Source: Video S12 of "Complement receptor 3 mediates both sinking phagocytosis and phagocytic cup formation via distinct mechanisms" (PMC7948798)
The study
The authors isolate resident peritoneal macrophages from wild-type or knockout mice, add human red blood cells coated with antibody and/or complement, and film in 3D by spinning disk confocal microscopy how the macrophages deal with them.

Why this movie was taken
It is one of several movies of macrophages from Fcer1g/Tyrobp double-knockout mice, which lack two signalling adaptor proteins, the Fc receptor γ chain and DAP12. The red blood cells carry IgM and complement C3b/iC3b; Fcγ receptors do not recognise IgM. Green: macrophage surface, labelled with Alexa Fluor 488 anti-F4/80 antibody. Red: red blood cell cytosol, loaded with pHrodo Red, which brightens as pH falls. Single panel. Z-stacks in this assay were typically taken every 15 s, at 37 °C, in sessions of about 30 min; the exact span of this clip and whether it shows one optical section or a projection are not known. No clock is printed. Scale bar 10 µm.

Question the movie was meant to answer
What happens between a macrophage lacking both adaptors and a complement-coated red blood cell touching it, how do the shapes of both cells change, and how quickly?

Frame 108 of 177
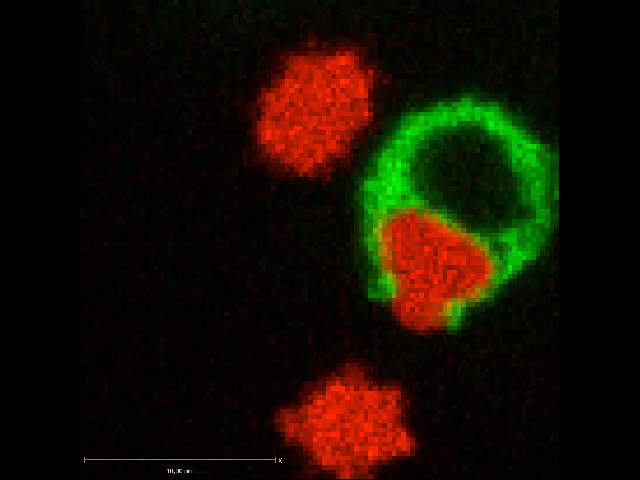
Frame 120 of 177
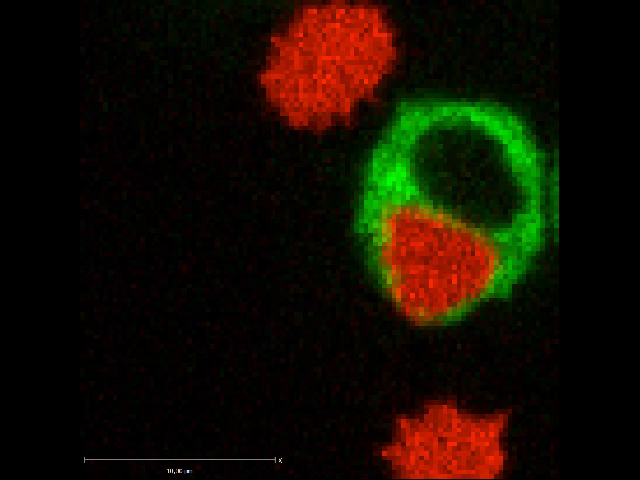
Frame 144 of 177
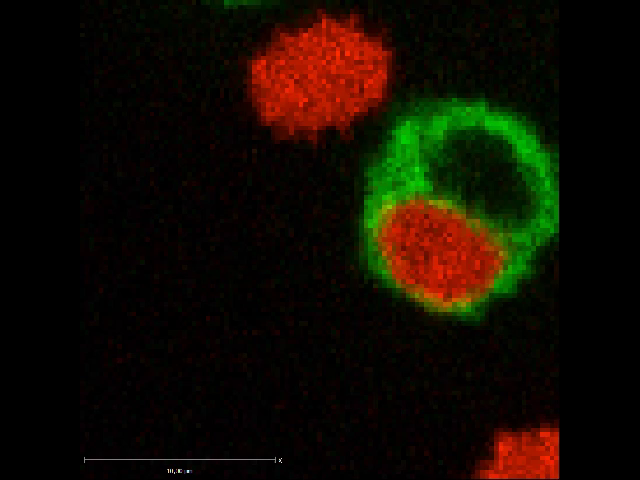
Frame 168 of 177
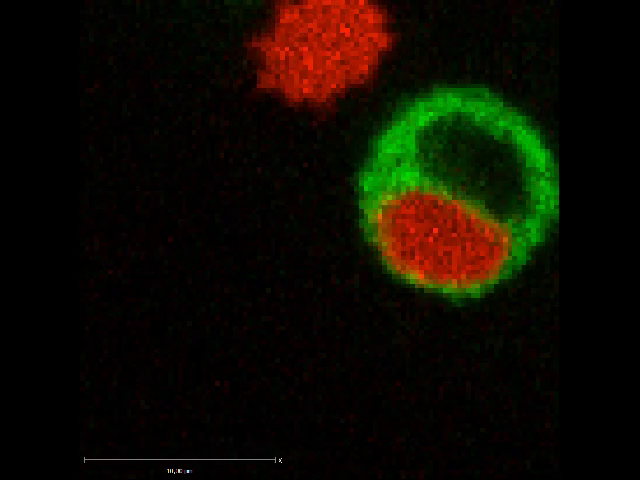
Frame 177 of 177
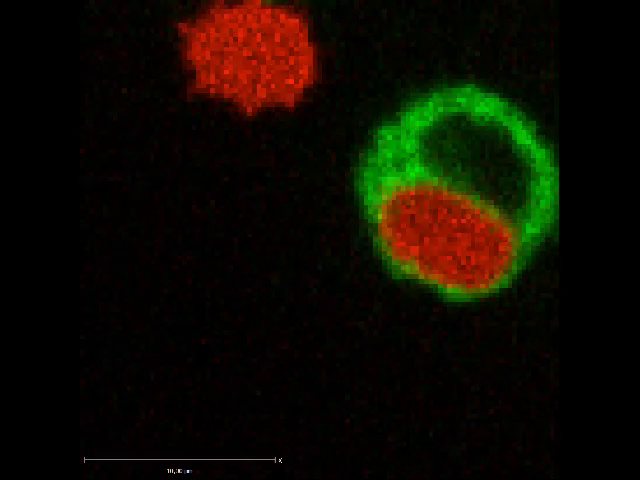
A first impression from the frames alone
Closure is followed by a second pointed or wedge-shaped episode, as if the closing rim pulses or slips repeatedly. F4/80 almost covers the blunt end at frame 126, the end becomes a bare nub by about frame 136, and the target is a covered oval at 141-144. At frame 151 it is again wedge-shaped toward the same end under a very thin F4/80 layer; a bright overlap spot marks that end at 156, and it is rounder by 161. Two episodes at the same place are harder to dismiss than one. At the usual 15 s per stack they are just over a minute apart. Inference: contraction may pulse at an incompletely fused mouth, or the mouth may close and partly reopen before it seals.

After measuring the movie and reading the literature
One late slip at closure; pulsing not shown
As one macrophage finished swallowing a red blood cell its covering briefly drew back once before closing, and about a minute later the already covered end looked pointed again for a single time point, which is too little to show that the mouth pulses or reopens.

The decisive tests cannot be run here: there is no outside dye, no actin or myosin label and only one optical plane. Pulsing or reopening of the mouth is therefore not shown. What follows is one target in one cell.

In this movie a macrophage lacking both adaptors draws in a complement-coated red cell through a narrow mouth. The first reader saw the last-covered end become pointed, round up, and point again, and suggested that the closing rim pulses or reopens. The file holds 60 separate sections 15 s apart, each shown about three times, so the claim rests on about twelve time points.

The first episode is real but differs from its description. The end is already narrow at frame 87 and stays 2.6-3.2 µm wide until 138. What changes is its cover. F4/80 rises to about a third of the cell's signal at 126, falls to about a fifth at 129-132, recovers by 135 and is continuous from 141, when the target rounds. That is a single retreat before closure, in one plane.

The second episode is one time point. At 150 the end narrows to about 3.5 µm between 4.2 and 4.55, more than pixel noise gives. F4/80 at the tip does not drop, so reopening is not seen. The target section is slightly smaller and the nuclear section slightly larger at just that time point, as a small change of plane could produce.

One result went against my first reading. I had cited an equal narrowing in an enclosed target in S9; the images show it was a red speck caught in the outline. With specks removed, such narrowing occurs in 1 of 11 time points here, 0 of 27 in S9 and 0 of 18 in S13's first target (one of three settings for S13). The wedge is therefore unusual, though still a single sample, and a second event does not make a rhythm. S11 has ambiguous flicker.

The source paper reports squeezing through a restricted orifice and rounding, and states that extended ruffles can retract and reappear on almost enclosed particles. Figure 7 shows what appears to be this cell but skips the interval; Figures 6 and 12 add nothing on closure pulses. Constriction at the rim and myosin II in closure are known from Fc receptor uptake.

Best reading: one irregular closure with one brief in-plane retreat, then an unexplained momentary wedge of a covered target. Brief renewed pulling at the closure scar remains possible, about 15%. The original z-stacks would separate shape from section.

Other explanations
1. Plane or tilt change, alone or as a contributor to the 150 wedge (about 40%; overlaps the best reading). For: one x-y section of a moving cell; at 150 the target area falls 28.8 to 27.8 µm² and returns to 29.1, while the dark nuclear hole rises 14.8 to 16.8 and returns to 15.0. Against: small changes; cell outline area barely changes (97, 96, 96 µm²); S9 and S13 are also single sections and show none.
2. Renewed pulling at the closure site without reopening (about 17%). For: same end, about 75 s after 135; above noise and controls. Against: one sample; no actin or myosin label; the first 'pulse' is the end of a narrow state lasting about 17 time points, so a rhythm is not shown.
3. Closing, reopening, then sealing after 144 (about 5%). Against: no F4/80 loss at 150. A hole below about 0.5 µm or out of plane would be missed.
4. Pixel noise or segmentation alone (about 3%). Against: three thresholds agree (3.56, 3.46, 3.31 µm), noise test, three mask-cleaning settings.
5. Bleaching or display scaling (about 3%). Both dyes dim slowly; F4/80 was normalised to the cell.

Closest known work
PMC7948798 (source; opened, selected passages) is nearest. Same: restricted orifice, hourglass then rounding, protrusions that retract and reappear on almost enclosed targets. Left as new: only a timed, measured late retreat in one cell, and an unexplained one-time-point wedge of a covered target.
PMC8585483 (opened, passages). Same: constriction of soft targets at the cup rim, myosin II specifically in closure, partial eating and popping. Differs: Fc receptor uptake of beads with actin and force data; no pulsing or reopening in the passages read.
PMC8191298 (opened). Commentary on the source; repeats narrow-orifice squeezing and hourglass shapes; no closure pulses.
PMC5897098 (abstract only). Integrin-dependent, stably unsealed phagosomes with an actin cuff on very long Candida hyphae; not pulsatile.
PMC13142426 (abstract only). Myosin 1e/1f in cup closure.

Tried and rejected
Withdrawn: the claim that S9 shows an equal narrowing; it was a red speck in the mask. An early tip-angle measure was too noisy. A minimum width over all directions picked other corners, so a sector toward the closure end was used. Control runs in checks failed from wrong start positions. In S13's first target, dips of 0.84-1.57 µm at 140 and 155 are not visible in the images; a 1.71 µm dip at 173, at the 1.0 µm setting only, was not inspected and is on the side next to the second red cell (direction, not the image, is the basis). S11 (6 of 12 points), S14 (10 of 46) and the second S13 target (4 of 5, at one setting, with a 0.64 µm dip at 185 away from the assumed closure side) tracked too briefly to count either way.

